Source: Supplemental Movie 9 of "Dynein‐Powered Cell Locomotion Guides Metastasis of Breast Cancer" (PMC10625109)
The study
The authors ask what forces move breast cancer cells, using drugs against non-muscle myosin II or microtubule motors on collagen patterns that imitate aligned tissue fibres.

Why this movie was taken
It compares human MDA-MB-231 cells (metastatic, triple-negative) in vehicle (DMSO, top) and in blebbistatin (+Blebb, bottom; 25 µM, inhibits myosin II), on soft (8.6 kPa, left) and rigid (55 kPa, right) gels. The gels carry 1 µm collagen-1 lanes, 15 µm apart, crossed at 22° into a rhomboid grid. Images are transmitted light, without fluorescent markers. Each condition has a narrow panel with one cell's computed centroid track (yellow) and a wider zoom that keeps that centroid stationary. One frame is 1 min; no clock is printed. Scale bars are given as 20 µm (track panels) and 50 µm (zooms), but these may be swapped. Time since drug addition is not stated for this clip.

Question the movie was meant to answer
How do cell shape and movement on the grid compare with and without blebbistatin, on soft and rigid gels?

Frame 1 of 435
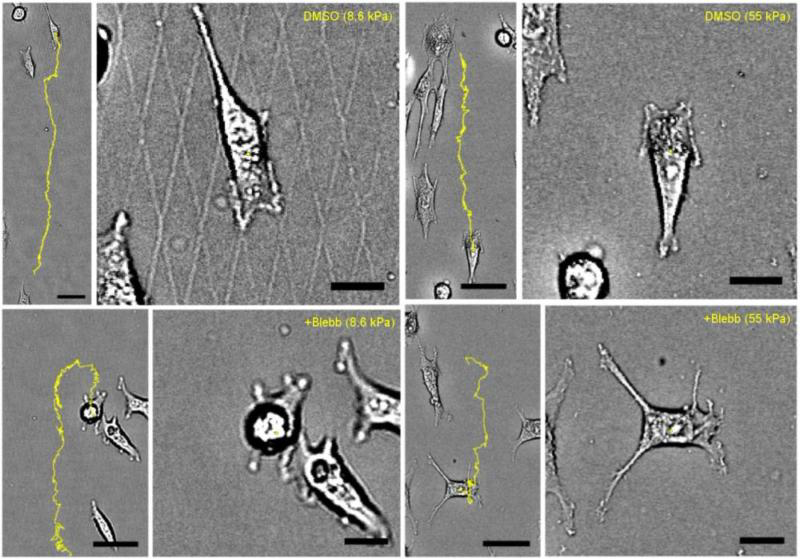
These human breast cancer cells crawl on gels where 1 µm collagen lanes, crossed into narrow rhombi, offer the main footholds. In mesenchymal migration generally, integrins grip collagen, actin polymerization (Arp2/3, formins) pushes the front forward, and myosin II pulls on actin to tension the cortex, strengthen adhesions and retract side arms and the rear. Microtubules and their motors also help to shape and move the cell. Blebbistatin holds myosin II in a weakly actin-binding state, so the experiment asks what shape and movement remain without its pull, and whether stiffness matters.

Both vehicle cells are already polarized along the grid's long axis: each has a broad, pronged end bridging neighbouring lanes and a tapered end, much longer and thinner on the soft gel. The wide end is probably the front, as the path drawn ahead of each cell suggests. The treated cell on rigid gel instead has a compact body with long, thin arms reaching in several directions, probably along crossing lanes, as expected if weak contractility lets competing protrusions persist. The treated cell on soft gel is round and refractile with short, knobbed processes. It may be in mitosis or poorly spread, so its shape cannot yet be credited to the drug, especially since round cells also occur in vehicle.

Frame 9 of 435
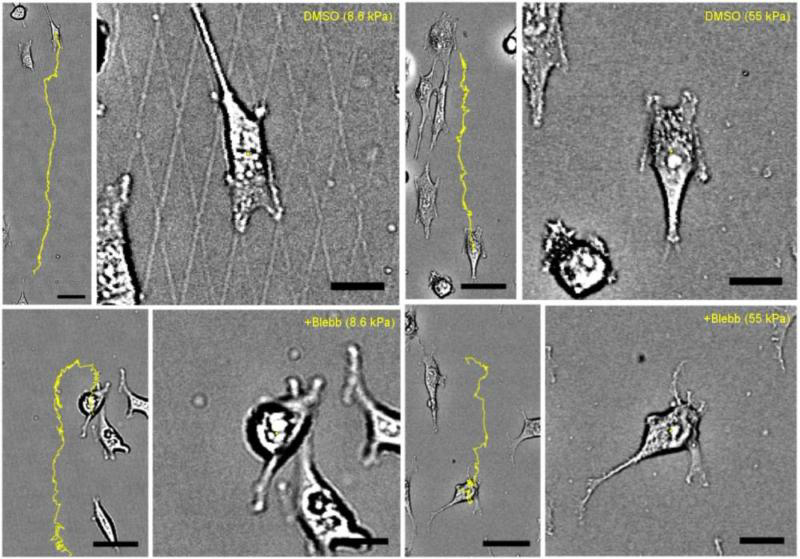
Blebbistatin has not stopped cells from withdrawing an arm. The treated cell on rigid gel loses one of its long arms: most of its length goes within the first minute, and the rest shrinks to a stub and merges into the body over the next few. Such an abrupt start suggests the tip's adhesions let go and the stretched arm recoiled, with membrane tension, residual myosin activity or microtubule motors possibly helping. The opposite arm holds, and the body, now more pointed, draws out toward it, so competition between arms can still be resolved.

The treated cell on soft gel keeps its round body while a straight process extends alongside it, in line with those on its other side, probably along a lane. Thin, flat cytoplasm carrying the knobbed tips lies partly behind the sphere and could be its own or a second cell's, so incomplete spreading and mitosis both remain open. A round vehicle cell on rigid gel also pushes out a ruffling or blebbing lobe.

The tracked vehicle cells keep their polarity; on rigid gel, the front prongs lengthen while the tail shortens, consistent with coupled protrusion and rear retraction.

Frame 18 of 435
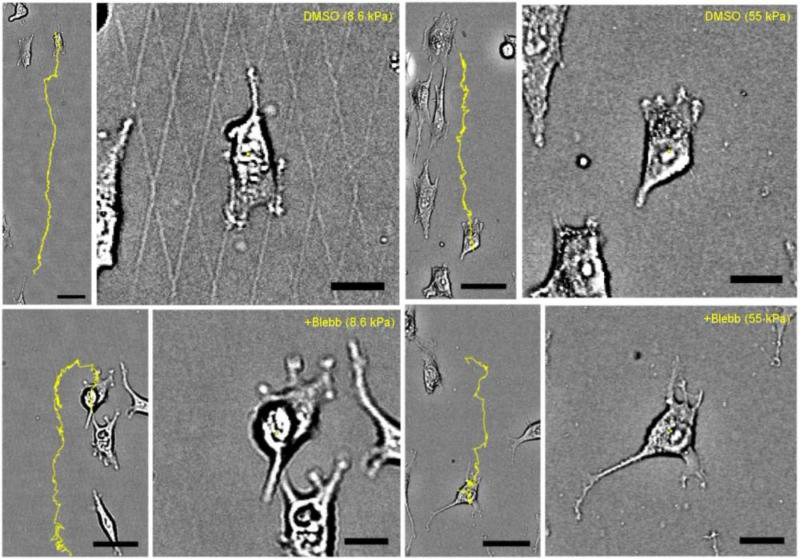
Both tracked vehicle cells now let go at the rear. On soft gel, the long tail holds for several minutes, then disappears within about two, leaving a buckled fold on the body and a short process. Its anchorage probably failed under tension that myosin II helped build; the treated cell's equally abrupt arm loss shows that speed alone cannot identify myosin's role. On rigid gel, the tail shortens gradually and the rear spreads between two corners before one releases. The pronged fronts persist through both changes, so polarity survives rear remodelling.

The round vehicle neighbour on rigid gel flattens within minutes into a pronged cell, showing that roundness there was transient.

With blebbistatin on soft gel, a thin fan with several knobbed tips spreads beside the round body, opposite a lasting tail. It may be the cell's own lamella or a flatter second cell partly hidden by the sphere, so mitosis remains open; either way, spreading continues with myosin II inhibited. A treated neighbour also forms two prongs. On rigid gel, the treated cell keeps its long arm while shorter ones remodel, with little change in overall shape.

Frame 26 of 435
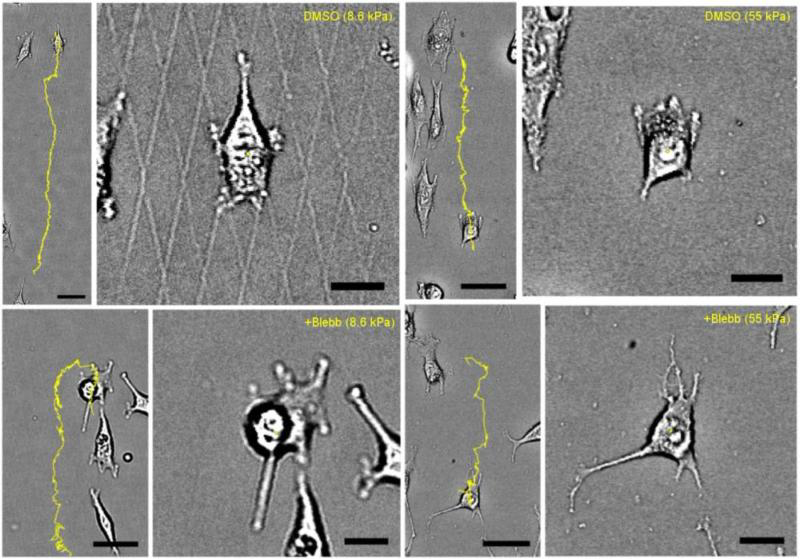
Rear release now advances the vehicle cell on rigid gel: it stretches into a spindle for several minutes, then its tail shortens within about two, leaving a blunt rear while the front holds four prongs and the cell moves along its path. On soft gel, the body inches forward as the new tail's tip stays anchored, so the buckled fold smooths into a taper.

With blebbistatin on soft gel, a tail beside the tracked round body lengthens steadily into a thin, even rod as that body shifts toward the fan beside it. The tip probably stays attached, with too little contractile pull to free it, though active growth could contribute. A neighbour narrows its two prongs into one tail and heads toward its other, pronged end; those prongs thus marked its rear. Another treated neighbour's arm shortens abruptly after minutes of stability, again suggesting adhesion failure and recoil.

On rigid gel, the treated cell keeps its long arm and draws out opposing ones, with little net travel, consistent with unresolved competition.

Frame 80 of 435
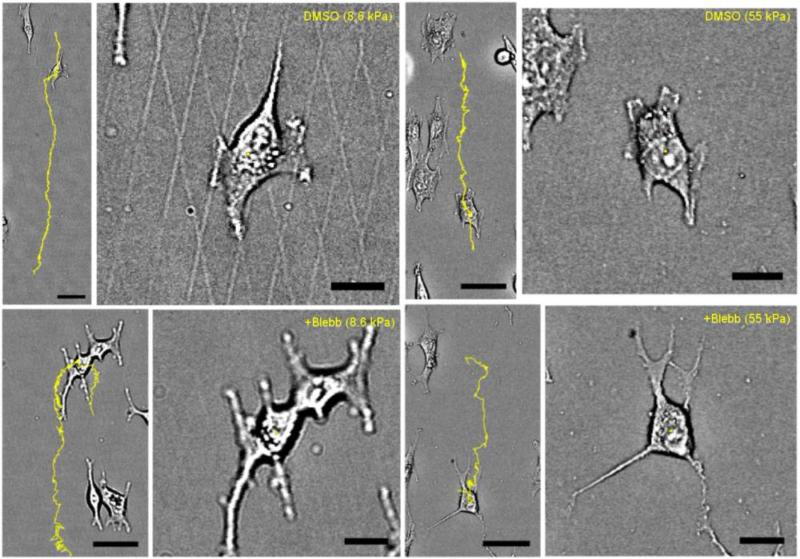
The treated round body on soft gel flattens, so its roundness was not a lasting effect of blebbistatin. It first pushes out a ruffling lobe, then prongs, and its rod-like tail disappears. The fan beside it is now clearly a second cell body, with its own apparent nucleus; the pair may be daughters after division or two touching cells. The second body draws out a long rear arm, which then lets go and collapses to a stub within about two minutes. The bodies shift apart in those same minutes, leaving a narrow neck, so that arm was probably holding the second body back against its opposite prongs. If they are daughters, such traction could substitute for the myosin-driven furrow, as it can in Dictyostelium lacking myosin II (PMC5735089).

On rigid gel, the treated cell barely travels: its left arm straightens as if under tension, while forked arms and a long beaded process hold it between opposing directions.

Vehicle cells keep advancing through cycles of rear remodelling. On soft gel, the anchored tail stretches for about 25 minutes and then collapses within about two, after which a rear corner is drawn out as the next tail. On rigid gel, the blunt rear spreads between two corners, and one becomes a new taper as the other gives way.

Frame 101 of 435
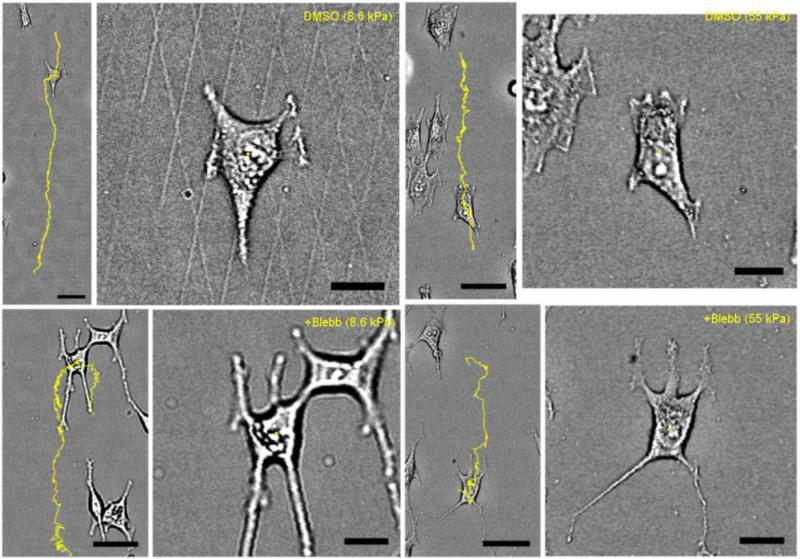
Without full myosin II activity, the treated cell on rigid gel now begins to resolve its competing arms. A third arm joins the fork, and thin lamella closes the gap between arms, leaving a webbed front. The body advances toward it as the beaded process shortens, while the long opposite arm stays attached and lengthens. Actin-driven protrusion with new adhesions probably supplies this bias.

On soft gel, the treated bodies move farther apart, but their bridge persists without thinning to a thread. Each extends a long process back along the grid, one seemingly reaching a neighbour. This branching adds length without clearing older arms.

The vehicle cell on soft gel loses its tail within three minutes, then spreads two rear corners backward while its forward process lengthens and narrows. Its shape thus inverts though its body still drifts forward, so the wide end does not reliably mark the front. On rigid gel, the vehicle front advances while the tail tip stays put, stretching the cell.

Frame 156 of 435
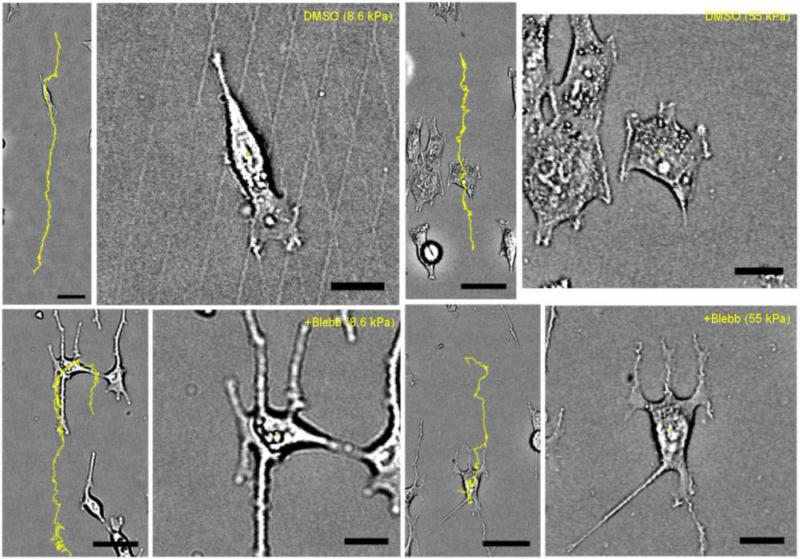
Without full myosin II activity, the treated cell on soft gel still clears an arm. One of its two long rear processes lets go and is drawn in within about six minutes, leaving a bulge that is later absorbed, while the two opposite arms lengthen steadily along the grid. The bridge to its partner now thins to a strand with a small bead, which could be a midbody or just trapped cytoplasm. The partner loses its long trailing process and spreads toward that side.

On rigid gel, the treated cell's three front prongs lengthen, but both rear arms remain and the body gains only about 9 µm in 55 minutes, so the competition between arms is still unresolved.

Vehicle cells instead clear their rears by repeated sudden releases. On soft gel, the cell forks its narrow front into two prongs joined by lamella; one rear corner then snaps in within about a minute, and the other, narrowed to a taper, collapses about 13 minutes later, probably under myosin II tension. A new tail follows, either growing backward or drawn out by forward movement. On rigid gel, two successive tapers each collapse within about a minute, some twenty minutes apart, before the cell broadens into a many-cornered shape while still advancing.

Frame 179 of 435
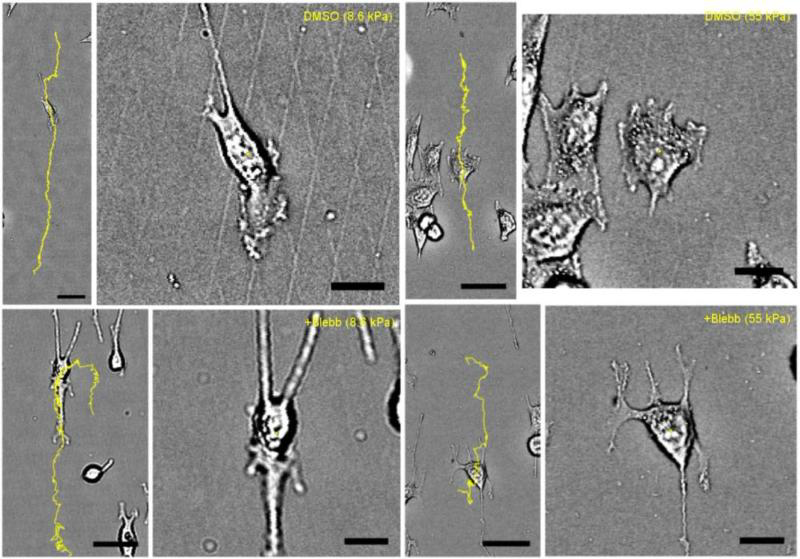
Even with myosin II inhibited, both treated cells lose a competing attachment abruptly. On soft gel, the bridge breaks within about two minutes, its stump recoils into a bulge and the body absorbs it, so the strand was under tension, probably from the two bodies crawling apart. The freed body shifts back into line with its long arms, a side arm shortens and the opposite process spreads pronged lamella. Its partner stays attached by a long arm and narrows to a teardrop. Farther along the grid, another treated cell parts from its neighbour and rounds up on one tail.

On rigid gel, the long oblique arm also lets go, curling and shrinking within four minutes. The body, almost still for the half hour before, then draws into a wedge over a single tail and moves about 12 µm toward its fanning prongs, so the stall was partly an anchorage problem.

Vehicle cells remodel without such branching: on soft gel, the tail thins and lengthens as the body advances behind a ruffling front; on rigid gel, the old taper releases and a short tail grows from mid-rear as front prongs multiply. A round neighbour there becomes a doublet, probably by cytokinesis.

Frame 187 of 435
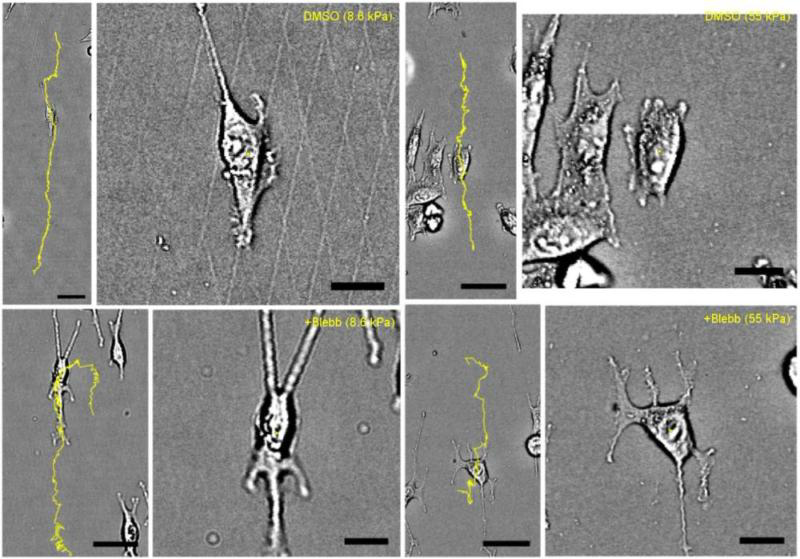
The vehicle cell on rigid gel now clears a whole flank. Its sideways-reaching corner shrinks and lets go within about five minutes, and the margin draws in to a smooth, taut, apparently thicker edge. The cell narrows from a many-cornered sheet to a spindle along the grid, keeping its front prongs. Myosin II-driven cortical tension would explain this, with adhesion release setting its timing. On soft gel, the vehicle cell keeps its tail while its ruffling lamella narrows and a hooked process forms near the rear.

With blebbistatin on soft gel, the neighbour that had rounded up on one tail swings round as that tail loses its hold, becomes a sphere and drifts out of view within about six minutes, far too fast for crawling. It has evidently detached; weak adhesion, rounding or injury could explain this. The former bridge partner stays attached by its long arm and extends a second process. The tracked cell keeps its long arms while two side arms curve out beside the opposite process. On rigid gel, the treated cell retains its prongs and tail with little travel.

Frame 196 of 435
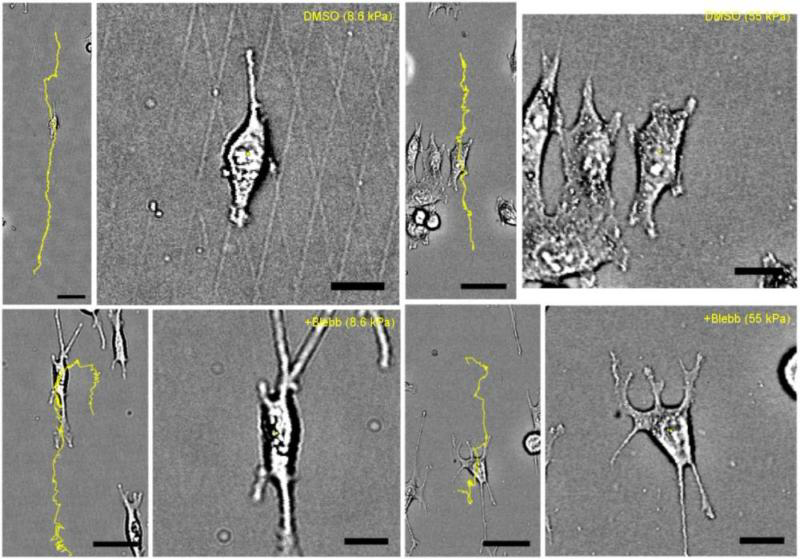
The vehicle cell on soft gel swaps one tail for another. Its long tail shortens to a horn within two minutes and is absorbed over the next few, while the hooked process I noted beside it straightens, lengthens and becomes the new tail. The ruffling flank also draws in, leaving a compact spindle still moving along its path. Release of the old anchor plus myosin II-driven cortical tension would explain this; the new tail may be partly drawn out as the body advances.

On rigid gel, the vehicle cell's rear extends backward while a new knob grows from its recently cleared flank, so that clearance did not lastingly block protrusion there.

With blebbistatin on soft gel, one of the two curved side arms vanishes within about a minute, but the other and both long rear arms remain. On rigid gel, the treated cell's beaded side process straightens into a second tail and its oblique arm tautens, with little travel. These arms carry tension despite the drug, probably from front traction, membrane tension or residual myosin.

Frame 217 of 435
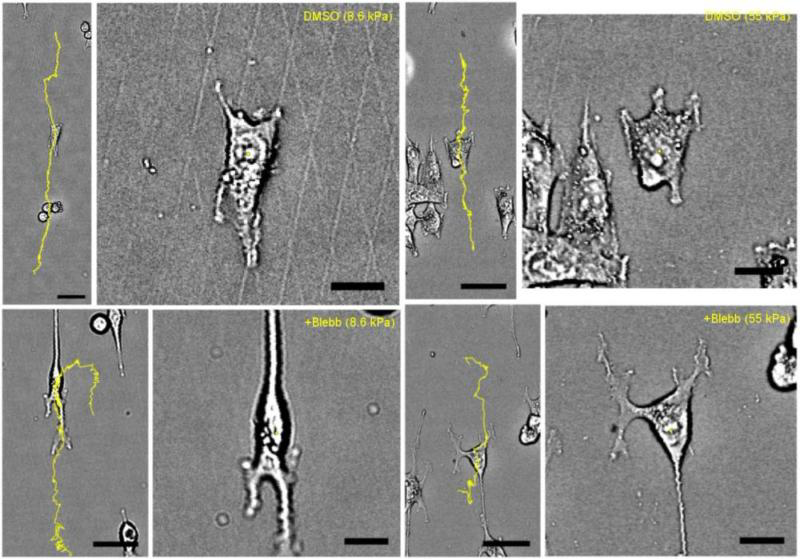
Both vehicle cells pair front extension with sudden release of the rear. On rigid gel, the rear first narrows from two corners to one taut taper that stays anchored while the body advances; within four minutes the taper is gone, leaving a thick, blunt edge that suggests recoil. A smaller flank spike remains as the rear hold, and the front keeps its prongs. On soft gel, the leading end forks and lengthens first, then the new tail disappears similarly quickly, leaving a wide rear with two corners. Myosin II tension on failing adhesions would explain both.

With blebbistatin, the cells also simplify. On soft gel, the oblique one of two long arms joins its neighbour at the base, the junction travels outward, and the free end then shrinks to a knob and is absorbed by about 15 minutes; one thick tail remains behind a forked front. On rigid gel, the second tail shrinks and is lost, and the middle prong merges into a webbed edge, leaving two branched arms and a single long tail. Arms can therefore be pruned with myosin II inhibited, but the remaining tails persist and travel stays small.

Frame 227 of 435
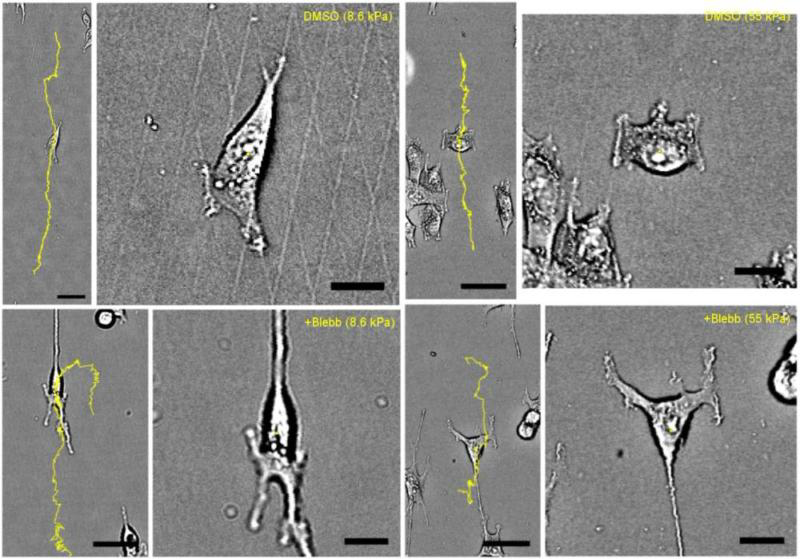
Tension on few anchors now reshapes both vehicle cells. On rigid gel, the flank spike that was the remaining rear hold becomes the point of one taper as the body advances, then lets go within about two minutes. The rear snaps into a thick, convex arc slung between two side corners, as expected when cortical tension, probably from myosin II, is balanced by adhesions on outer lanes. On soft gel, the cell gathers its rear: one of its two rear prongs withdraws within about four minutes while the other lengthens and is drawn out obliquely as the next tail. The opposite, leading end broadens into corners with ruffling lamella.

With blebbistatin, branch turnover stays local. On rigid gel, one arm loses its rearward branch over several minutes and its margin straightens, but the opposite arm grows a similar branch. The body nevertheless moves about 11 µm in ten minutes toward its webbed front while the tail stays attached, so a persistent rear anchor slows advance without preventing it. On soft gel, the front spreads lamella and lengthens a process, with only about 5 µm of travel behind it and the long tail still held.

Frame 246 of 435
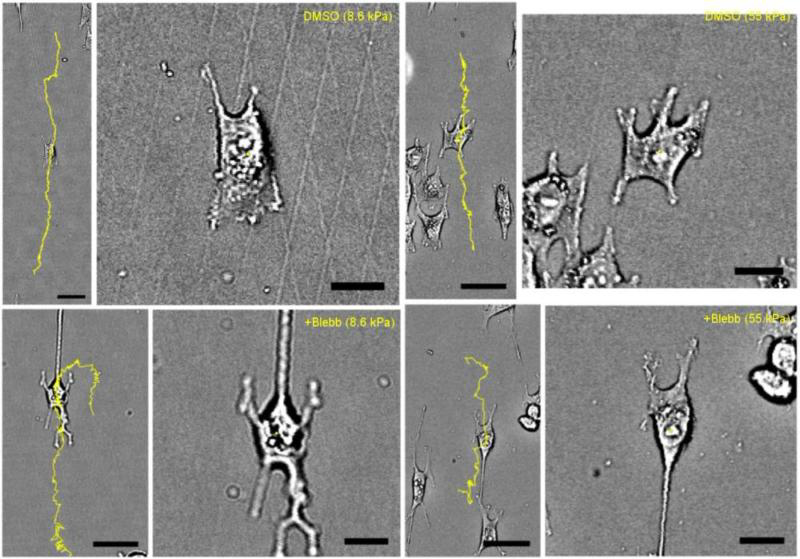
The vehicle cell on soft gel draws in its oblique rear taper over about ten minutes while a second rear prong grows on the next lane. Its opposite end spreads ruffling lamella across many corners, and the cell centre moves about 25 µm that way in 19 minutes, so front spreading and rear withdrawal stay coupled. On rigid gel, the vehicle cell's convex rear becomes concave arcs between corners. A middle point then grows into a tail as the outer corner draws in, while three prongs extend in front, consistent with myosin II tension between adhesions.

With blebbistatin on rigid gel, one arm collapses to a stub within about six minutes and is absorbed, while the middle prong takes its place. The opposite arm's hanging branch also shortens. The body shifts about 14 µm in nine minutes during the collapse and only about 2 µm in the next ten, as if freed from an opposing pull; the tail holds. On soft gel, the treated cell creeps toward its fork while two side arms grow backward beside its persistent tail and one front arm branches again. Protrusion without full myosin activity thus adds arms even as others are lost.

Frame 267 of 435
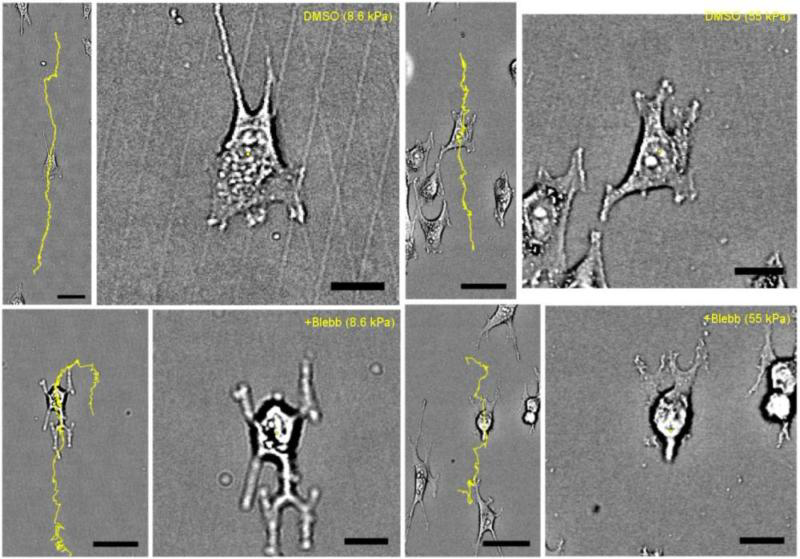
With myosin II inhibited, both treated cells now release their main rear anchors. On soft gel, the tail lets go within about three minutes and curls into a thick hook, which the body absorbs over the next several. The buckling shows slack after a stretched tail is freed; a vehicle tail also folded when it let go, so it need not mark weak contractility. On rigid gel, the tail, whose tip meets the front of a following neighbour, shortens for several minutes, then collapses to a stub within about five. The body rounds up and its pace more than doubles, to about 1.5 µm per minute toward the branched front, so the tail had been holding it back. Whether the neighbour disturbed that anchor cannot be told.

The vehicle cell on soft gel advances steadily toward its ruffling, broad end while one rear prong's tip stays fixed beside debris. That prong is therefore drawn out into the new tail. On rigid gel, the middle rear corner shrinks away, leaving a concave edge between an anchored taper and the flank, with little travel.

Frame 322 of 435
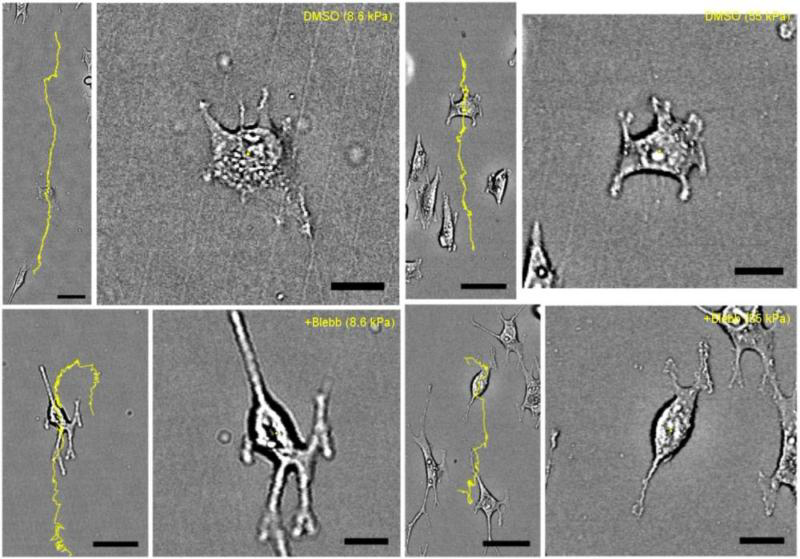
Even with myosin II inhibited, the treated cell on rigid gel resolves its arms into a single axis. Over about half an hour its several front prongs shrink unevenly: one side dwindles to a thin spike, while the other spreads lamella and forks. A new tail then lengthens behind a body that narrows into a spindle. Losing its old anchor is followed by real travel, about 43 µm in 55 minutes, at least matching the vehicle cell on rigid gel (about 35 µm) though less than the one on soft gel (about 56 µm). Actin-driven traction, with residual myosin or microtubule motors, could account for this.

With blebbistatin on soft gel, the cell loses a side arm and then one long arm, but the survivor lengthens opposite several branches, and the body gains only about 23 µm.

Vehicle cells repeat collective rear clearance. On soft gel, the long tail shortens, then folds into the body, which broadens while advancing. On rigid gel, corners merge into one taper, which collapses within about five minutes. The shortened cell then rebuilds a concave rear between two adhesive corners, consistent with myosin II tension.

